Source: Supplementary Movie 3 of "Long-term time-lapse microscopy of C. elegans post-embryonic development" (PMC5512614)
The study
The authors confine single C. elegans larvae, moving and feeding, in small hydrogel chambers with bacteria as food, and use fast fluorescence imaging to follow cells from hatching towards adulthood.

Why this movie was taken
Seam cells form a row along each side of the larva and divide repeatedly, asymmetrically or symmetrically. Adults of the uncharacterized mutant strain MBA48 have variable seam cell numbers, so lineages were followed in individual animals. This movie shows the V1 lineage in one MBA48 larva carrying wIs51[SCMp::GFP], a nuclear seam cell marker (grey on black). Seam cells keep nuclear fluorescence; daughters that become hypodermal cells lose it, but their nuclei can be visible for a time. White arrowheads below the strip mark the seam cells of the lineage; other nuclei are unmarked. Single panel, probably computationally straightened and aligned to the posterior-most seam cell, as stated for the companion wild-type movie. Imaging was every 20 min; the printed clock gives hours after hatching (0 to 34 h). Scale bar 10 µm.

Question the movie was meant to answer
When do the cells of this lineage divide in the mutant, and what becomes of the daughters of each division?

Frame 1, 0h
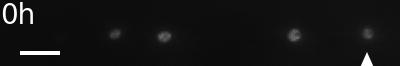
Seam cells are epidermal stem-like cells embedded along each flank of the larva, beside the large hypodermal syncytium hyp7. In wild type, V1 normally divides asymmetrically once per larval stage: the anterior daughter usually leaves the seam and fuses with hyp7, adding a nucleus to the growing skin, while the posterior daughter stays a seam cell. Wnt/β-catenin asymmetry signalling is known to bias these fates. Early in L2 an additional symmetric division gives two seam daughters, doubling the lineage. Seam number therefore depends on each daughter's fate as well as on how often cells divide. MBA48 adults vary in that number, so following V1 can show whether an individual departs from this pattern and at which division. SCMp::GFP reports seam identity, though inherited protein may linger in a daughter that has already changed fate.

At hatching the lineage is still a single undivided cell: V1, marked by the arrowhead, has one small, round, fairly dim nucleus with no sister beside it. The three unmarked SCMp::GFP-positive nuclei anterior to it are probably head seam cells, perhaps H0 to H2, though position alone cannot prove that. Their compact, separate nuclei, with darker interior patches that may be nucleoli, suggest interphase. Nothing here yet distinguishes the mutant from wild type.

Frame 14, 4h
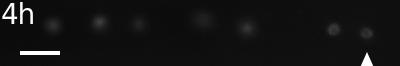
V1 has made its first larval division, its L1 division, along the body axis. Its nucleus was still single in the first two readings of the 3 h hour, when it was larger and brighter than at hatching around a prominent dark area, probably the nucleolus. By the last 3 h reading two blurred nuclei had replaced it, and at 4 h two rounded sister nuclei lie about 8 µm apart. Only the posterior one carries the arrowhead, matching the wild-type pattern in which V1.p remains seam. Both sisters have similar SCMp::GFP, probably inherited from V1, so the movie does not yet show V1.a leaving the seam or fusing with hyp7.

Two anterior neighbours divided almost in step with V1: the same blurred reading catches them as elongated double smears, and by 4 h two pairs follow one single nucleus. This supports the H0 to H2 assignment, since H0 is known not to divide in L1. Before division, the H2–V1 gap widened from about 18 to 27 µm, probably partly through growth. The V1 lineage still looks normal.

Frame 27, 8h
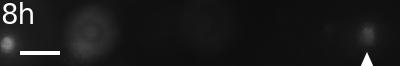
The two V1 daughters now differ in SCMp::GFP as expected for an asymmetric L1 division, because both are changing. V1.p, equal to its sister at 4 h, has become about two to three times brighter, while V1.a has declined gradually to a little over a third of its 4 h level. In the sharpest 8 h view V1.a holds about one seventh of V1.p's signal in an intact round nucleus; its near absence at the latest reading is mostly blur. Such a slow decline needs nothing more than lost promoter activity with decay or dilution of inherited protein. Fusion with hyp7 could contribute, but membranes are unlabelled. V1.p shows no second division, so V1 itself follows the wild-type pattern.

The next lineage forward may not. The nucleus expected to be H2.p, about 40 µm ahead of V1.p, was as bright as the V1 daughters at 4 h and has since faded in step with V1.a. In the companion wild-type larva the corresponding cell stays brighter than V1.p. Its anterior sister has apparently divided again, as in wild type. H2.p is therefore probably leaving the seam here, an early mutant departure, though its identity rests on position.

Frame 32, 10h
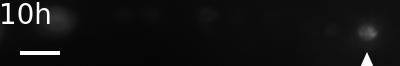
V1.p stays in interphase from 8 to 10 h, between its L1 and L2 divisions: its nucleus remains single, and late in the interval it shows mottled bright and dark areas, perhaps around nucleoli. Its SCMp::GFP is now about twice its 4 h level, which fits continued expression in a cell that keeps seam identity.

V1.a now looks firmly out of the seam programme. A weak nucleus remains about 9 to 10 µm anterior to V1.p, at roughly an eighth to a sixth of its sister's signal, so defocus alone does not explain the difference. Its position favours a persisting nucleus, probably in hyp7, over cell death, though fusion itself is not visible.

Around 9 h, two bright nuclei and four dim ones lie anterior to V1.p. The bright ones are probably H0 and the seam daughter of H1, whose dim sister sits beside it. The other three are probably the two daughters of H2.a and then H2.p, the nearest, about 38 µm from V1.p. H2.p carries only a fifth to a third of V1.p's signal, whereas in the companion wild-type larva it outshines V1.p at the same age. This mutant has therefore apparently lost a seam cell from the neighbouring lineage.

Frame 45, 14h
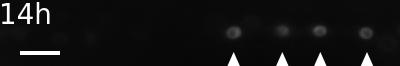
V1.p has entered its L2 proliferation, passing through two rounds of division in under about two hours. Its first division gives two marked daughters by 11 h, consistent with the symmetric L2 division. Both are still single in the first two 12 h readings and have divided along the body axis by the last, producing four nuclei. In wild type this second round is asymmetric: V1.pa and V1.pp each give an anterior hypodermal and a posterior seam daughter.

Here all four carry arrowheads, unlike L1, when only V1.p was marked. All keep comparable SCMp::GFP at 14 h, including the first and third, the expected hypodermal daughters. This is the first hint of a mutant departure within the V1 lineage, a second round turned symmetric in fate. Brightness alone cannot yet prove it, since V1.a faded only over several hours after L1. In other work, forcing RNT-1 and BRO-1 expression in L2 makes the same anterior daughters stay seam (PMC6899014), so lost Wnt polarity is not the only possible cause.

The daughters spread from about 20 to 33 µm and show dark nucleolus-like centres, suggesting interphase. A faint nucleus that sat just ahead of the first L2 pair and later slides alongside the row is probably V1.a.

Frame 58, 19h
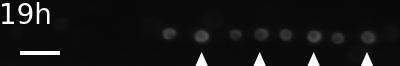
All four V1 descendants have now made their L3 division, so the whole lineage was still dividing as seam. In wild type, the anterior daughters of the second L2 round become hypodermal and stop dividing. In the companion wild-type larva they had fallen to about a fifth of a seam sister's SCMp::GFP some three hours after that round. Here all four cells are equally bright at 17 h, more than four hours after it, and the first and third then divide, strongly supporting the earlier suspicion that this round was symmetric in fate. The mutant enters L3 with four V1-derived seam cells instead of two.

The cells remain single through 17 h; their dimness at 15 to 16 h recovers, so it reflects how the larva lay. Around 18 h they divide slightly out of step. The most posterior is already a pair when its anterior neighbour shows two large diffuse patches, probably reporter released at nuclear envelope breakdown and now parting into two daughters. At the next reading the first cell has become a pair while the second is still diffuse. By 19 h there are eight nuclei in sister pairs 6 to 8 µm apart. Only posterior sisters are marked, suggesting restored asymmetry. Anterior sisters still carry reporter, so their exit is not yet visible.

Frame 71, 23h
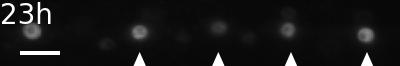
The L3 division now resolves as asymmetric in all four branches: each posterior sister keeps its seam identity, while each anterior sister loses SCMp::GFP. The sisters were still similarly bright through the 19 h readings. By 21 to 22 h the anterior nuclei have fallen to roughly a fifth to a half of their marked sisters, and by 23 h only traces remain. Fading over about three to four hours resembles V1.a's gradual decline in L1. MBA48 can therefore still specify the hypodermal fate here, so within this lineage its defect looks confined to the second L2 round rather than a general loss of polarity.

The fading nuclei also drift off the seam line. The most posterior one slides forward until it lies beside the third marked cell, about 19 µm from its sister, as might be expected if it had joined hyp7, though fusion is not visible.

The four seam nuclei stay undivided. Their row lengthens from about 41 to 57 µm, probably mainly through body growth. The whole row dims at 20 h, early at 21 h and in the 22 h hour, then recovers. In the 20 and 21 h dips the most posterior anterior sister appears on the opposite side of the row, so the larva has probably rolled over and this flank is seen through its body.

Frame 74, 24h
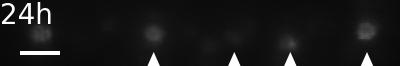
The L4 round is probably beginning in the second V1-derived seam cell. At 24 h its single nucleus has given way to two weak glows about 7 µm apart, the spacing of newborn sisters after the earlier rounds, and the arrowhead now sits under the posterior one. A faint hypodermal nucleus lies separately in front of them, so it does not account for the pair. The glows are too blurred to be sure. The other three cells still have one nucleus each, so the extra cells gained in L2 have persisted into the fourth larval round.

The second cell's low signal therefore probably comes from sharing its reporter between two daughters, not from loss of seam fate. The rest of the row, including the unmarked anterior seam nucleus, has been blurred for about an hour, as in earlier dips when this flank was turned away.

The row, steady at about 57 to 58 µm, shortens to about 53 µm in the last 20 minutes. Growth cannot do this; body bending or muscle contraction probably does, so small spacing changes should not be read as cell migration.

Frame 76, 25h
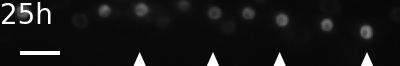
All four V1-derived seam cells have made their L4 division, about six hours after the L3 round and within about 40 minutes of each other. The second cell probably led at the previous reading. Late in the 24 h hour the third and fourth are pairs too, while the first is a broad haze several nuclei wide, perhaps in mitosis but badly blurred. By 25 h four sister pairs lie along the body axis, with centres about 8 to 10 µm apart. The L2 extra cells are therefore fully competent seam cells that divide again with their neighbours. The second marked cell's division settles the doubt about its fate.

Only posterior sisters are marked, predicting four asymmetric divisions, but anterior sisters still carry most of their sisters' SCMp::GFP, probably inherited. Both nuclei of the second pair are about half as bright as the others, so its dim anterior sister is not yet evidence of early loss. Very faint nuclei off the row are probably the hypodermal daughters from L3. In wild type this round is the last, leaving two V1 seam cells; here four are expected.

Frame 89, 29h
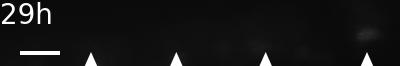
The L4 division is resolving as asymmetric, and the four posterior daughters are starting to look different from their sisters. By 27 h the marked nuclei have grown from round, about 3 µm across, to larger ovals about 5 µm long along the body axis, each with a dark, nucleolus-like centre. Their anterior sisters stay smaller, rounder and mostly dimmer. The marked cells are probably stretching along the seam as their sisters leave. In wild type, seam cells reconnect this way before fusing together late in L4, but unlabelled membranes hide both steps here.

The sisters lose SCMp::GFP at different rates. At 27 h the second pair's anterior nucleus has a fifth to a third of its sister's signal, while the first and fourth still hold about 70 to 85%. A clear view early in the 29 h hour shows all four near 30 to 40%, so the slow ones are catching up. The row lengthens from about 57 to 72 µm, probably through growth and posture.

Late in the 27 h hour, at 28 h and again now, even marked cells nearly vanish. In these views the most posterior sister lies on the opposite side of the row, mirror-fashion, so the larva has probably rolled and this flank is seen through its body. No further division is visible.

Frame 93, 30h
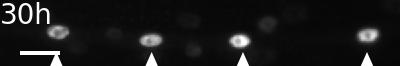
The L4 division now reads as asymmetric in all four branches, leaving four V1-derived seam cells where wild type would have two. The posterior daughters are single oval nuclei about 5 µm long with dark, nucleolus-like centres. Their SCMp::GFP has risen to roughly twice the level of the clear view early in the 29 h hour, while their sisters have not gained, so the seam cells are probably expressing the reporter afresh. In the intervening dim readings the most posterior sister again appears on the opposite side of the row, so the larva had probably rolled, hiding this flank behind its body.

Small, round, much dimmer nuclei, probably the anterior daughters, persist between them, five to six hours after division. The first cell's likely sister was already dim late in the 29 h hour, before leaving view. Another lies off the row near the third cell. It is probably the most posterior sister, since its gap to the fourth cell widens from about 18 to 25 µm, echoing the L3 shift expected of a nucleus in hyp7. Fusion remains unseen.

The row lengthens from about 72 to 77 µm, mostly behind the third cell; posture, growth and nuclear repositioning could all contribute. No marked cell divides.

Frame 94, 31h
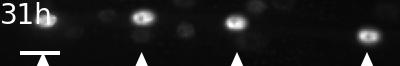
The four V1-derived seam cells stay undivided a little over six hours after their L4 division, about as long as the whole interval between the L3 and L4 rounds. That favours the terminal cell-cycle exit expected after L4 in wild type, so this mutant's extra cells probably stop dividing on schedule. Each keeps one bright oval nucleus; the dark notch in the third is probably its nucleolus seen in a different plane, not mitosis.

The most posterior sister, the slowest to lose SCMp::GFP, is now nearly as dim as the other putative hypodermal daughters while the marked cells remain bright. Its nucleus also sits farther from the fourth cell, about 28 µm instead of 25, and closer to the third. This fits continued forward movement within hyp7, though fusion is still unseen.

The row lengthens from about 77 to 81 µm with all three gaps widening by about 4%, suggesting growth or body stretching rather than migration of individual seam cells.

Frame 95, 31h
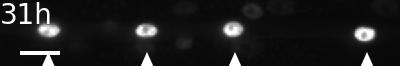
The four V1-derived seam cells remain in interphase, still without any sign of a further division, which adds a little weight to cell-cycle exit after L4. Each keeps a single oval nucleus, and all four show dark interior areas where SCMp::GFP is excluded, probably nucleoli. The third cell's notch now appears as an enclosed dark spot, supporting the earlier reading that it was a nucleolus and not mitosis. Their slightly brighter signal continues the rise since 29 h, although it is now near the top of the recorded range and sharper focus may add to it.

The most posterior sister stays dim, even though its own nucleolus-like centre is now resolved, so its reporter loss is not just blur. It remains about 28 µm from the fourth cell, so its forward shift did not continue here.

The row shortens from about 81 to 79 µm, mostly between the second and third cells, while the nuclei fall into a straighter line. My earlier preference for growth or stretching was too strong: changes this small lie within postural variation. Seam fusion cannot be judged without a membrane marker.

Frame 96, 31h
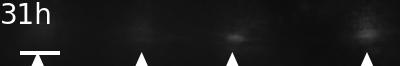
The four V1-derived seam cells most likely remain seam cells in interphase, and the near-total loss of their SCMp::GFP signal says little about fate. GFP is too stable to disappear from every cell within about 20 minutes, and the dim hypodermal nuclei vanish at the same time. The larva has probably rolled onto its other side, as at 28 h, when the neighbouring nuclei appeared mirror-reversed across the row; this flank would then be viewed through the body. Larvae are known to make such 180° turns, mostly in the sleep-like phase around a molt (PMC5384828). The loss is graded along the body: the third and fourth cells leave smeared traces, the second is barely detectable and the first is gone.

A synchronous mitosis could also disperse the reporter at nuclear envelope breakdown, but it would not explain the loss from the hypodermal nuclei. Still, this frame cannot test cell-cycle exit or seam fusion. The marked positions suggest a row lengthening from about 80 to 82 µm, within postural variation and uncertain because the first nucleus is not visible.

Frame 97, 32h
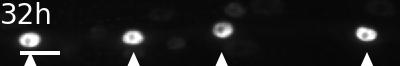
The four V1-derived seam cells have not divided again, and all four have kept their seam identity. Each returns as one bright oval nucleus, about 5 µm long, with an enclosed dark spot that is probably the nucleolus. A synchronous mitosis at the previous reading would have left sister pairs, so that possibility falls away and a temporary roll of the larva remains the best explanation for the drop. About seven hours after L4, they have now outlasted the roughly six-hour L3-to-L4 interval, which strengthens the case for cell-cycle exit with four seam cells instead of two.

The hypodermal nuclei reappear too, still far dimmer in the same focus. The brightest, beside the third cell, is probably the most posterior L4 sister. It now lies about 33 µm from the fourth cell rather than 28, and closer along the axis to the third. The third-to-fourth gap widened by only about 2 to 3 µm, so stretching does not readily explain all of this, but the third cell also sits off the line of the others. Local bending could contribute, and one reading cannot show renewed forward movement. Fusion with hyp7 remains unseen.

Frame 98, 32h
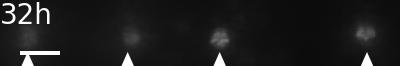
The four V1-derived seam cells most likely persist unchanged, and this interval adds nothing reliable about their fate. SCMp::GFP falls steeply in all four within about 20 minutes and the dim hypodermal nuclei vanish too, repeating the late 31 h drop that fully recovered. The loss is again strongest anteriorly: the first cell is only a haze and the second a faint blur, while the third and fourth keep weak, mottled nuclei. A larva rolled onto its other side, with this flank seen through the body, explains this better than a shared loss of identity.

The patchiness of the third and fourth nuclei is probably scattering through tissue combined with dark nucleoli. Neither has become a sister pair, so it is not evidence of a new division, though mitosis cannot be excluded from this frame alone. The row stays at about 84 to 85 µm, so the cells keep their spacing. The forward shift of the most posterior L4 sister cannot be followed here.

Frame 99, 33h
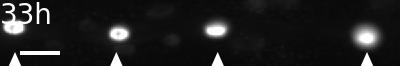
The four V1-derived seam cells have kept their identity and still have not divided, now about eight hours after L4, longer than the six hours between the L3 and L4 rounds. Each returns as a single bright oval nucleus with no sister pair. This rules out a completed division during the dim reading and shows that the SCMp::GFP drop was a matter of viewing, most likely a roll of the larva, and not of expression. The first two cells show enclosed dark spots, probably nucleoli, while the fourth now has a blurred halo, so it lies out of focus here. Cell-cycle exit with four seam cells instead of two is increasingly likely.

Several very faint nuclei reappear between and beside the seam cells, probably hypodermal daughters that have not regained the reporter. Near the third cell they are too weak to say which is the most posterior L4 sister, so its forward shift remains unresolved.

The row lengthens from about 85 to 88 µm, mostly between the second and third cells; posture and growth could both contribute. Seam fusion remains untestable.

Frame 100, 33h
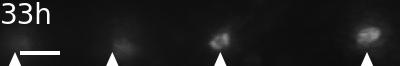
The four V1-derived seam cells probably remain unchanged. Their abrupt loss of SCMp::GFP most likely comes from how the larva is lying, because the late 31 h and late 32 h drops both recovered and the faint hypodermal nuclei have vanished again too. The first cell is barely a haze and the second a faint smear, while the third and fourth keep weak but textured nuclei. That texture fits a larva rolled onto its other side, with this flank viewed through scattering tissue, better than simple defocus.

The third nucleus forms a broken ring about 5 µm across around a dark centre, probably its nucleolus. The brighter patches at opposite ends are joined by that rim, so they do not show a sister pair, though early mitosis cannot be excluded from this reading alone. The row stays near 88 µm, and neither fusion nor hypodermal nuclear movement can be judged here.

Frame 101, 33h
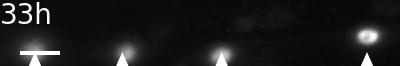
The four V1-derived seam cells still carry SCMp::GFP and show no new division, so the recovery again argues that the preceding dimming came from how the larva lay and not from loss of seam fate. The fourth cell is clearest: one sharp oval nucleus, about 5 µm long, with its reporter forming a closed ring around a dark centre, probably the nucleolus. The other three return as single soft glows, brighter than before but too blurred to show internal structure. The third shows no sister pair, which weakens the early-mitosis alternative, although blur and its position at the edge of the view limit that test.

The row shortens from about 88 to 83 µm. Almost all of this comes from the two anterior gaps, each about 10% shorter, while the third-to-fourth gap stays near 36 µm. The anterior three nuclei also fall out of line with the fourth, so the larva has probably bent or contracted anteriorly; growth cannot shorten the row. Only very faint off-row patches, possibly hypodermal nuclei, reappear, and seam fusion remains untestable.

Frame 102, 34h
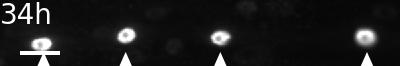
The four V1-derived seam cells stay undivided with their seam identity intact, about nine hours after L4. Each has one bright oval nucleus with an enclosed dark spot, probably the nucleolus. The third cell's is now sharp and shows no sister pair, so the early mitosis left open at 33 h did not lead to a division. Cell-cycle exit is the likely reading, although nine hours cannot prove it permanent.

Several hypodermal nuclei reappear, but stay far dimmer in the same view, including a round one with a dark centre between the second and third cells. If the off-row nucleus about 28 to 30 µm anterior to the fourth cell is the most posterior L4 sister, its forward shift has not continued, and the 33 µm read at 32 h was probably mostly posture.

The row measures about 81 µm instead of 83, within postural variation. So far, asymmetric L1, L3 and L4 divisions flank an apparently symmetric second L2 round, which best explains four seam cells instead of two; fusion remains unseen.

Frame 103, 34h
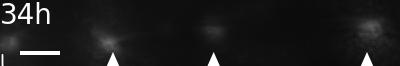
The four V1-derived seam cells most likely keep their fate unchanged as the recording ends. Their SCMp::GFP collapses to faint glows within about 20 minutes and the dim hypodermal nuclei vanish with it, as in earlier drops that recovered. GFP is too stable for shared promoter shut-off to explain this, so the larva has probably rolled, turning this flank away. This time the loss is not graded toward the head: the first two cells still glow while the third is the faintest, so the tissue in the light path, and not distance along the body, probably sets how much each loses. The fourth nucleus is mottled and spread out, suggesting scattering through tissue.

The row lengthens from about 81 to 90 µm, with all three gaps widening by roughly 8 to 17%. That is too fast for growth and probably reflects body extension or bending, perhaps with some error from straightening blurred images.

No sister pair is resolved, but blur prevents a test of division, and fusion remains untestable.

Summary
Seam cells are stem-like epidermal cells that renew themselves while supplying nuclei to the growing hypodermis. At hatching V1 is one cell. It divides late in the 3 h hour; V1.p then brightens while V1.a slowly fades, to about a seventh of its sister by 8 h. V1.p divides by 11 h, and both daughters divide again late in the 12 h hour. In wild type that second round is asymmetric, but here all four products keep the reporter and divide again at about 18–19 h, so it was apparently symmetric in fate. This L3 round is asymmetric: anterior sisters fade by 21–23 h. The four seam cells divide again at about 24–25 h, the second probably first, and the anterior sisters dim at different rates until about 31 h. Four oval seam nuclei then brighten and persist without visible division, consistent with cell-cycle exit. Shared signal drops probably come from the larva rolling over: in many of them, off-row neighbours appear on the opposite side of the row. This lineage ends with four seam cells instead of the two expected in wild type.

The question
The movie answers this clearly for division times and mostly for daughter fates. Single V1 (0 h) becomes two cells by 4 h, two seam cells by 11 h, four by the end of the 12 h hour, eight nuclei at 19 h and four new sister pairs at 25 h. Posterior daughters of the L1, L3 and L4 rounds stay seam; anterior daughters lose most of the reporter, seen at 8, 23 and 30–31 h. The L2 anomaly rests on four equally bright nuclei at 17 h, when the companion wild-type larva's anterior daughters had already faded, and on their division by 19 h. Fusion with hyp7 is only inferred, final exit is unproven, and one larva cannot explain variable numbers across MBA48.

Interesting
First, anterior fate fails in one V1 round only, in both branches, then recovers. This need not mean lost polarity: POP-1 asymmetry persists in normal symmetric divisions, and forced RNT-1/BRO-1 in L2 makes anterior daughters stay seam and divide in L3 (PMC6899014). I am confident of the pattern here, not of its generality. Quantifying POP-1, RNT-1 and BRO-1 during L2 would separate these routes.

Second, this larva may lose a seam cell as well as gain two. The cell in H2.p's place fades with V1.a by 8 h and carries a fifth to a third of V1.p's signal at 9–10 h, whereas wild-type H2.p outshines V1.p. Opposite errors in one animal would make seam number variable, as in *lin-22* mutants (PMC5690688). Confidence is moderate, since identity rests on position; tracing all head seam lineages would test it.

Third, the most posterior anterior daughter shifts forward after both L3 and L4, reaching about 19 µm from its sister some four hours after each, against about 13 µm four hours after L4 in the companion wild-type larva. It may be moved within hyp7, or displaced as its sister elongates. It also fades later than the second pair's sister (at 27 h about 70–85% of its sister's signal, against 20–35%), perhaps through later fusion. Confidence is low to moderate. A junction marker with photoconverted nuclei would time fusion and movement.

